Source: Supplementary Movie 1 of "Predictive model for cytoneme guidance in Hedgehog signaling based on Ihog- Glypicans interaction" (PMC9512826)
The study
The authors work on cytonemes, thin filopodia-like extensions that carry signals between cells, in the Drosophila wing imaginal disc. There, posterior compartment cells produce Hedgehog and anterior compartment cells receive it. They change the levels of the Hedgehog co-receptor Ihog and of the glypicans Dally and Dlp, and combine imaging with a mathematical model to study cytoneme behaviour and orientation.

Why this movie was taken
Most cytoneme measurements in the paper come from fixed discs, so a live ex vivo disc was filmed. The label reads "Hh Gal 4 > Ihog YFP": the hh driver makes posterior cells overexpress YFP-tagged Ihog (about 40 h of induction). Single greyscale panel; white is Ihog-YFP. Anterior cells do not express the tag; the compartments are not labelled. Numbered coloured dots (1 blue, 2 green, 3 red, 4 cyan) are manual tracking marks on selected cytonemes. Third-instar disc in M3 medium, confocal, 40x, stacks of about 8 µm, one per minute; 14 frames, clock 0 to 13 min. Scale bar 15 µm.

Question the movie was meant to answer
How do cytonemes from Ihog-overexpressing cells behave over minutes in a living wing disc?

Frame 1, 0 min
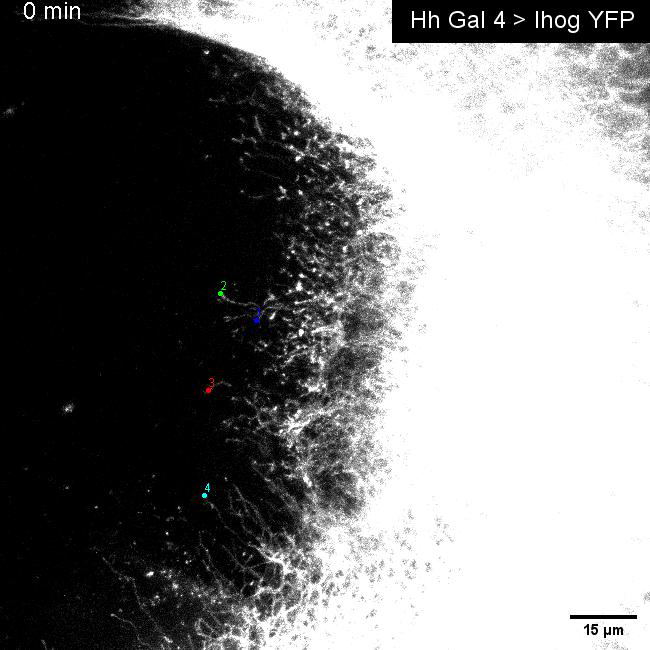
The wing disc is an epithelial sheet split into two cell populations: posterior cells make Hedgehog, and anterior cells respond to it. Hedgehog is lipid-modified and associates tightly with membranes, so it does not spread easily by free diffusion. Earlier work indicates that producing and receiving cells meet through cytonemes, actin-based extensions found mostly at the basal side of the epithelium. Ihog, a transmembrane adhesion protein and Hedgehog co-receptor, decorates these extensions, binds the glypicans Dally and Dlp on neighbouring cells, and when overexpressed is known to stabilise cytonemes. The movie asks how much such cytonemes still grow and shrink over minutes.

The posterior cells are loaded with Ihog-YFP, so their bodies merge into one saturated mass at the gain needed to show their thin extensions. The unlabelled territory beside them is, by the logic of the driver, the anterior compartment. Cytonemes already cross into it all along the border, so the network was built before filming. Some are short and tangled with bright Ihog puncta; others, like those near tip 4, run roughly 20 µm, side by side and branched in places. Isolated puncta farther out could be shed membrane or pieces of cytonemes outside the imaged depth. One frame cannot say which tips are growing, retracting or stable.

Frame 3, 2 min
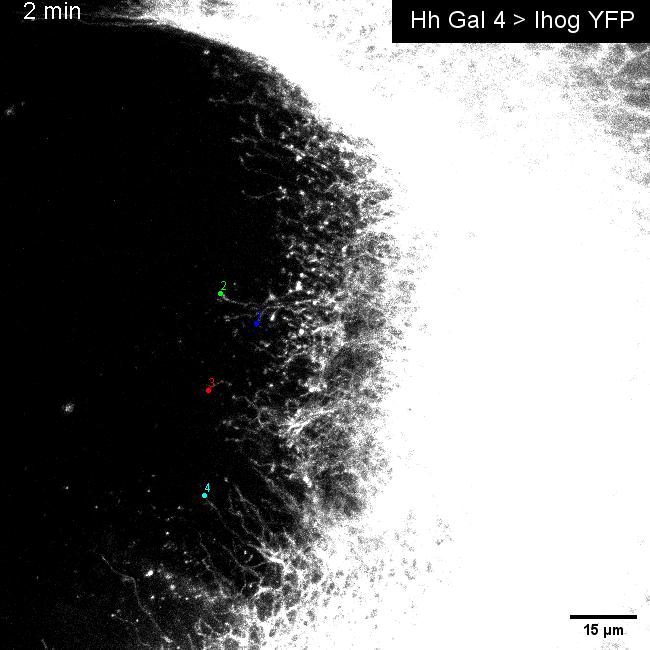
Most of the cytonemes hold their reach over these two minutes. The tracked tips 2, 3 and 4 stay where they were, and the parallel, branched bundle beside tip 4 keeps its layout, so the posterior cells are maintaining extensions already in place. That fits the known stabilising effect of excess Ihog, probably through adhesion to glypicans on anterior cells: in other discs, Ihog-labelled posterior cytonemes depend on anterior glypicans [PMC5565369]. Two minutes is too short to call them static, and without a normal-Ihog disc the movie cannot show that Ihog is the cause.

Tip 1 is the exception: its mark advances slightly away from its shaft, by somewhat under 1 µm. Slow actin-driven extension could do this, but so could a bending shaft, and the step is close to the precision of manual tracking.

Ihog-YFP along the shafts behind tips 2 and 4 stays at about the same level, with no sign of net loading or loss. Bright puncta near the lower border begin to shift by about half a micrometre or less, which could be slight tissue movement and does not show growth.

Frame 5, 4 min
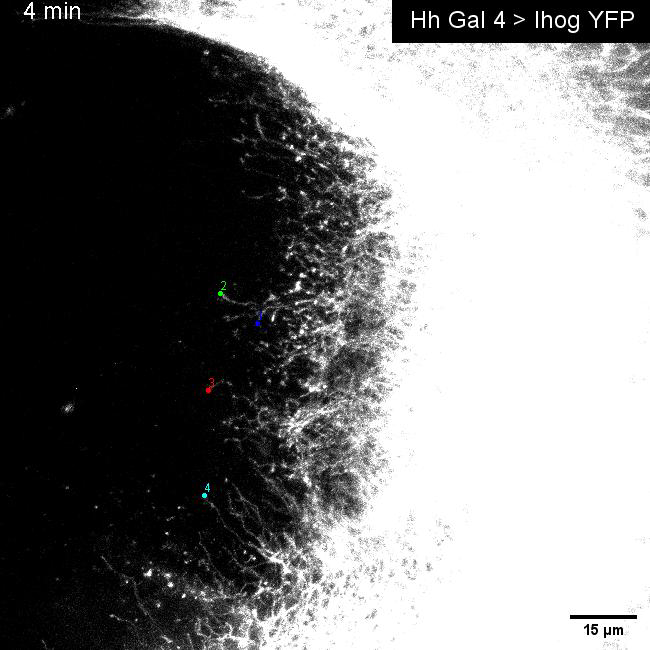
The posterior cells keep their cytonemes at nearly constant length. Tips 2, 3 and 4 have now held position for four minutes, and the branched bundle beside tip 4 keeps its layout. In the pupal abdomen, cytonemes normally extend and retract over minutes and excess Ihog makes them persist, so these tips fit the stabilised state. A steady tip need not mean inert actin: assembly at the tip could be balanced by rearward flow, which a membrane-bound Ihog tag would not reveal.

Tip 1 does not continue its earlier advance. Its mark shifts sideways by about half a micrometre or less, then comes partly back, which suggests a swaying shaft or tracking error and weakens the earlier idea of slow extension.

The shaft behind tip 4 is again clearly visible without any gain in reach. Small changes in brightness among the puncta and thin shafts near the lower border flicker from minute to minute, so they give no evidence of directed Ihog transport.

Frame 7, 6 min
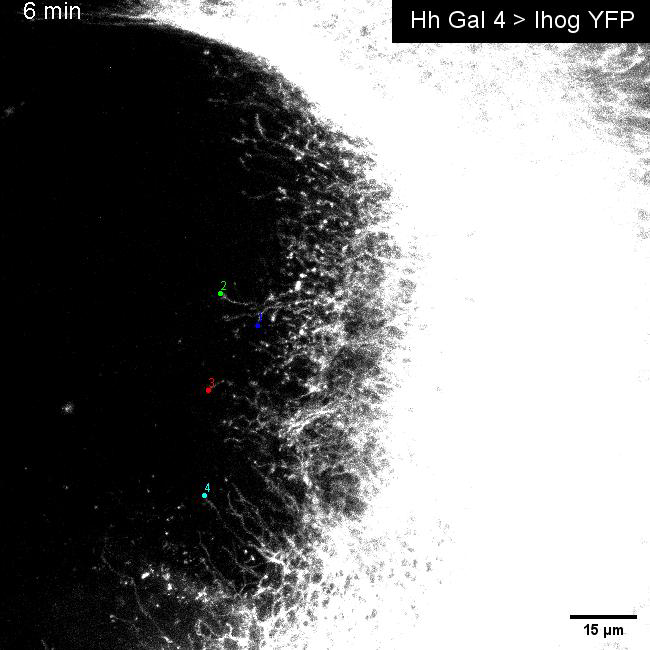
The posterior cells go on holding their long cytonemes at a fixed reach. Tips 2, 3 and 4 have now kept their marked positions for six minutes, and the branched bundle beside tip 4 is still in place.

Tip 1 is the one that moves. Its cytoneme curves off a strand that runs back toward the posterior cells, passing close to the shaft behind tip 2, so the two may touch or only cross. The mark steps outward by about 1 µm in the first minute, then gives back about half in the next. About 1 µm per minute is plausible for actin assembly at a filopodial tip, and the return could be rearward flow briefly winning. Because this shift runs roughly along the process, small bouts of growth and shrinkage deserve more weight than my last note gave them, though bending or tracking error still fits. If real, stabilisation would be uneven: long cytonemes anchored, probably by Ihog-mediated adhesion, while another tip still probes.

Two of the brightest puncta near the lower border have by now shifted together by roughly 1 µm since the start, away from the main posterior mass. Isolated puncta closer to tip 4 have not moved, so this is probably local tissue movement at another depth rather than Ihog transport along cytonemes.

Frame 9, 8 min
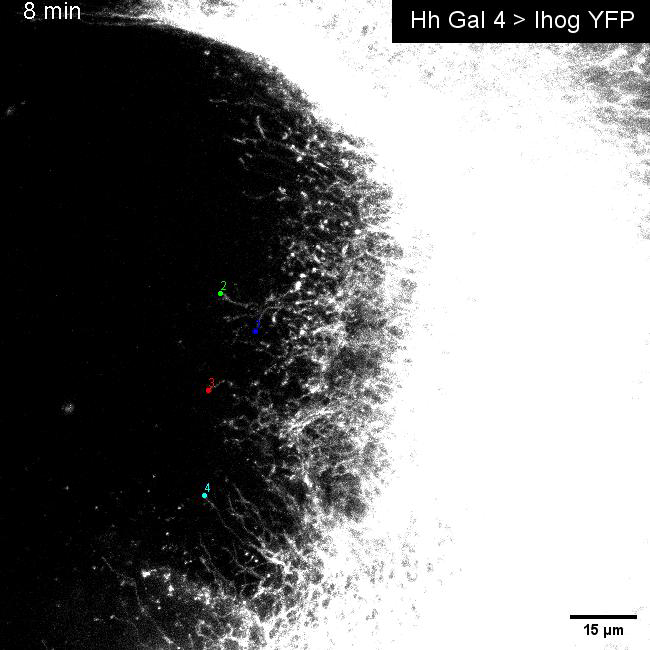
The cytoneme ending at tip 1 is now most likely growing. Its mark moves away from the shafts behind tip 2 in two successive steps, about 1 µm in the first minute and about half that in the second, and the thin process leading to it can be followed toward the mark. Two steps in the same direction, without the earlier return, make tracking error a weaker explanation and favour net extension, though a bending shaft or a stretch entering the imaged depth could add to it. Actin assembly at the tip outpacing rearward flow could drive this, but actin is not labelled here.

Tips 2, 3 and 4 hold their positions through eight minutes, as does the branched bundle beside tip 4. Excess Ihog therefore does not freeze every cytoneme: long ones persist while a short neighbour still extends. All these posterior cells carry the driver, so the difference probably lies in local adhesion, perhaps to glypicans, or in each cytoneme's age. The movie cannot separate these.

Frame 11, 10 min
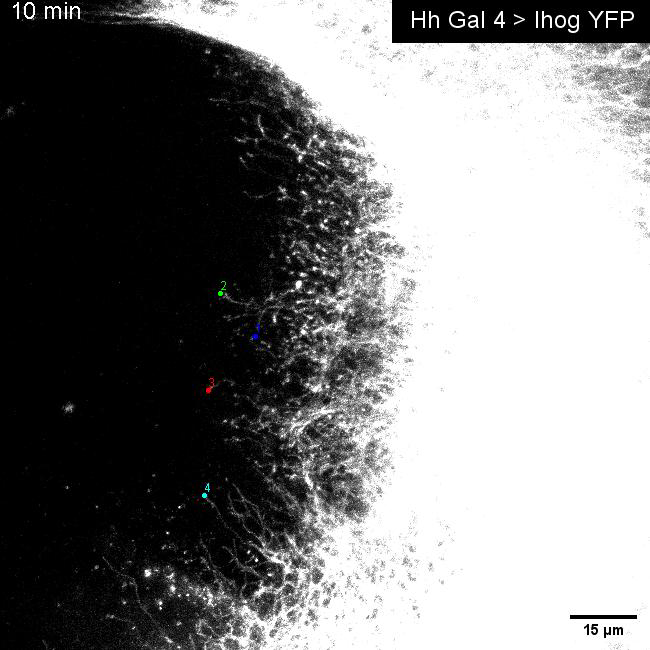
The cytoneme ending at tip 1 keeps growing, now at a steady pace. Its mark advances by roughly 0.6 µm in each of these two minutes, making four successive steps in the same direction and about 2.5 µm since 6 min. That consistency makes random tracking error unlikely. Growth at this rate fits slow actin assembly slightly outpacing rearward flow, with membrane carrying Ihog following the tip. The process runs roughly along the compartment border, so it does not carry Ihog deeper into anterior territory; it may be exploring nearby cell surfaces, though no contact can be identified.

The posterior cells keep tips 2, 3 and 4 in place through ten minutes, and the bundle beside tip 4 retains its branches, strengthening the case for long-lived extensions. Membrane outlines near the lower border look sharper, probably because the imaged depth shifted slightly; such a shift could exaggerate the apparent growth at tip 1, but would less readily explain its steady run.

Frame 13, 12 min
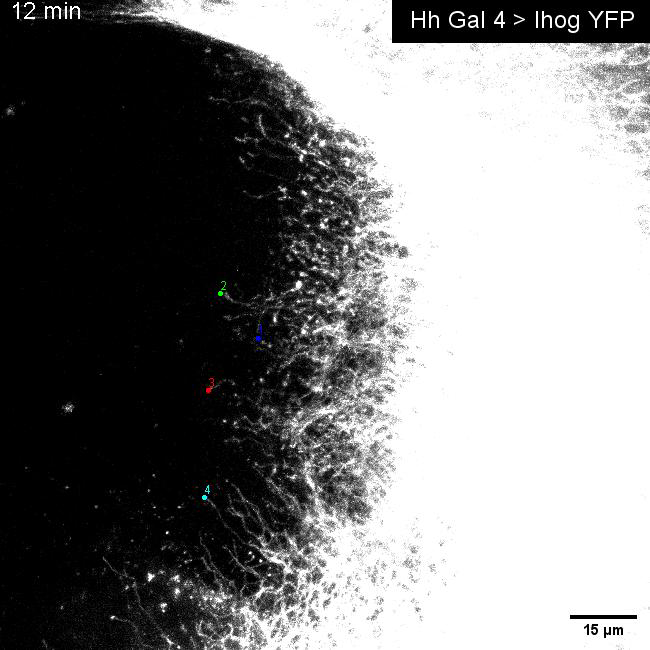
The cytoneme ending at tip 1 has interrupted its steady growth. Its mark holds still for the first minute, then shifts by a little under 1 µm in the second, mostly sideways toward the posterior cells. The shaft itself moves sideways by no more than about 0.3 µm, so much of that step is probably placement of the mark, with a little bending possible. The steady pace I described at 10 min was therefore a bout rather than a lasting state. Nothing shows what halted it; actin assembly may briefly have been matched by rearward flow.

A new thin process, about 3 µm long, becomes visible beside the proximal part of the shaft behind tip 2: it is absent at 10 min, faint at 11 and distinct at 12, while that shaft does not brighten. It could be a fresh extension, but a filament swinging or rising into the imaged depth fits too.

The posterior cells still maintain the cytonemes at tips 2 and 3. Their marks stay put, yet the visible shafts behind them have slipped roughly half a micrometre toward the posterior cells since the start, along with the nearby network, so the tissue is slowly shifting there. Tip 4 makes its first step, about 0.4 µm and partly back toward its base; slight retraction is possible, but this is near tracking precision.

A thin cytoneme beside the tip 4 bundle, clearer since 10 min, brightens along its length rather than from its tip, so it has more likely entered the imaged depth than grown.

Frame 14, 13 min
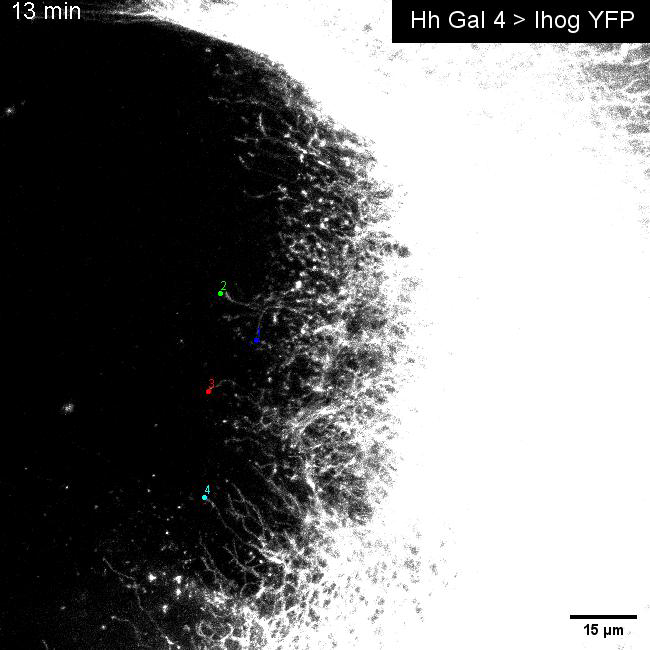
The cytoneme ending at tip 1 resumes extending: its mark moves about 0.6 µm, again mainly away from the shafts behind tip 2. Ihog-YFP can now be followed almost continuously to the mark, along a curved process about 6 µm long, in territory where little signal was visible at the start. That supports real growth in bouts rather than a wandering mark, although entry into the imaged depth could add to it. The process continues smoothly into its own strand leading back toward the posterior cells, so it need not be a branch of the shaft behind tip 2, which it passes closely. Actin assembly probably outpaces rearward flow during the bouts.

The short process that appeared beside tip 2's shaft is still present. The mark at tip 2 stays fixed, but the shaft's visible end now sits slightly short of it, by well under 1 µm; the slow shift of nearby tissue toward the posterior cells can account for much of this. Tip 4 does not continue its backward step, weakening the suggestion of retraction. Tip 3 shifts by only about 0.3 µm, within tracking error, and the branched bundle beside tip 4 persists.

Over 13 minutes, then, the posterior cells maintain most of their tracked long cytonemes while at least one keeps growing. This fits Ihog-mediated stabilisation known from other work, but four selected cytonemes without a normal-Ihog control cannot establish cause, and Hedgehog transfer is not visible here.

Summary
Posterior wing disc cells make Hedgehog, and their cytonemes can bring its membrane-bound signalling machinery close to anterior receiving cells. Ihog, a Hedgehog co-receptor that also binds glypicans, marks these extensions here. At 0 min the posterior cells already have a dense cytoneme network reaching into anterior territory, some of it about 20 µm long and branched. They largely maintain it: the marks on tips 2, 3 and 4 shift by no more than about 0.5 µm in 13 min, and the branched bundle beside tip 4 persists. Underneath the marks, the network around tips 2 and 3 creeps roughly half a micrometre toward the posterior cells, so smaller changes in reach cannot be resolved. In the pupal abdomen, excess Ihog stabilises about three quarters of cytonemes by slowing their growth and retraction [PMC8410076], and in the disc posterior Ihog cytonemes depend on glypicans in anterior cells [PMC5565369].

The cytoneme ending at tip 1 behaves differently. It wavers until about 6 min, advances in successive steps to 10 min, pauses to 12 min, then extends again by 13 min. Ihog-YFP along its shaft reaches farther as the mark advances, so growth does not rest on the mark alone. Its tip ends about 4.5 µm from its start, averaging roughly 0.35 µm per minute. Actin assembly probably outpaces rearward flow during these bouts.

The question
The movie answers partly. Cytonemes from Ihog-overexpressing cells are mostly long-lived over minutes, yet not all are frozen. Comparing 0 and 13 min shows the persistence of tips 2–4 and the bundle; 4, 8, 10 and 13 min show the advance at tip 1, with its shaft clearest at 13 min. A short process beside tip 2's shaft also becomes visible at 11–12 min, by growth or by entering the imaged depth. No full cycle of extension and retraction appears among the tracked cytonemes, so their lifetimes exceed the recording and cannot be measured. Only four chosen cytonemes are tracked, by hand, and movement in depth could alter apparent length. Without normal-Ihog discs, the movie cannot show that Ihog causes the stability; without labelled Hedgehog, it cannot show signalling.

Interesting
First, the growing process at tip 1 passes close to the shaft behind tip 2 and then runs roughly along the border. It continues smoothly into its own strand from the posterior side, so crossing or contact looks more likely than branching, but the imaging cannot settle it. Sparse labelling with an actin reporter and finer depth sampling would test whether stable cytonemes serve as bases for local exploration.

Second, cytonemes near tip 4 are long and parallel, whereas those nearer the middle of the border are short, tangled and rich in Ihog puncta. Local glypican or matrix differences could shape them, as could Ihog–Ihog adhesion between cytonemes, which modelling predicts would lengthen and bundle them [PMC8131103]; tissue tilt is an equal rival. Full-depth imaging with Dally and Dlp labelled, then mosaic glypican loss, would separate these.

Third, several isolated Ihog puncta lie well inside anterior territory and hold their places to within about 0.4 µm from 0 to 13 min, whereas two bright puncta near the lower border move about 1 µm away by 6 min and later return together, probably with local tissue movement. The stationary ones could be shed vesicles, material taken up by anterior cells, or parts of unseen cytonemes. I am unsure which; anterior membrane and endosome markers, with deeper stacks, would help.

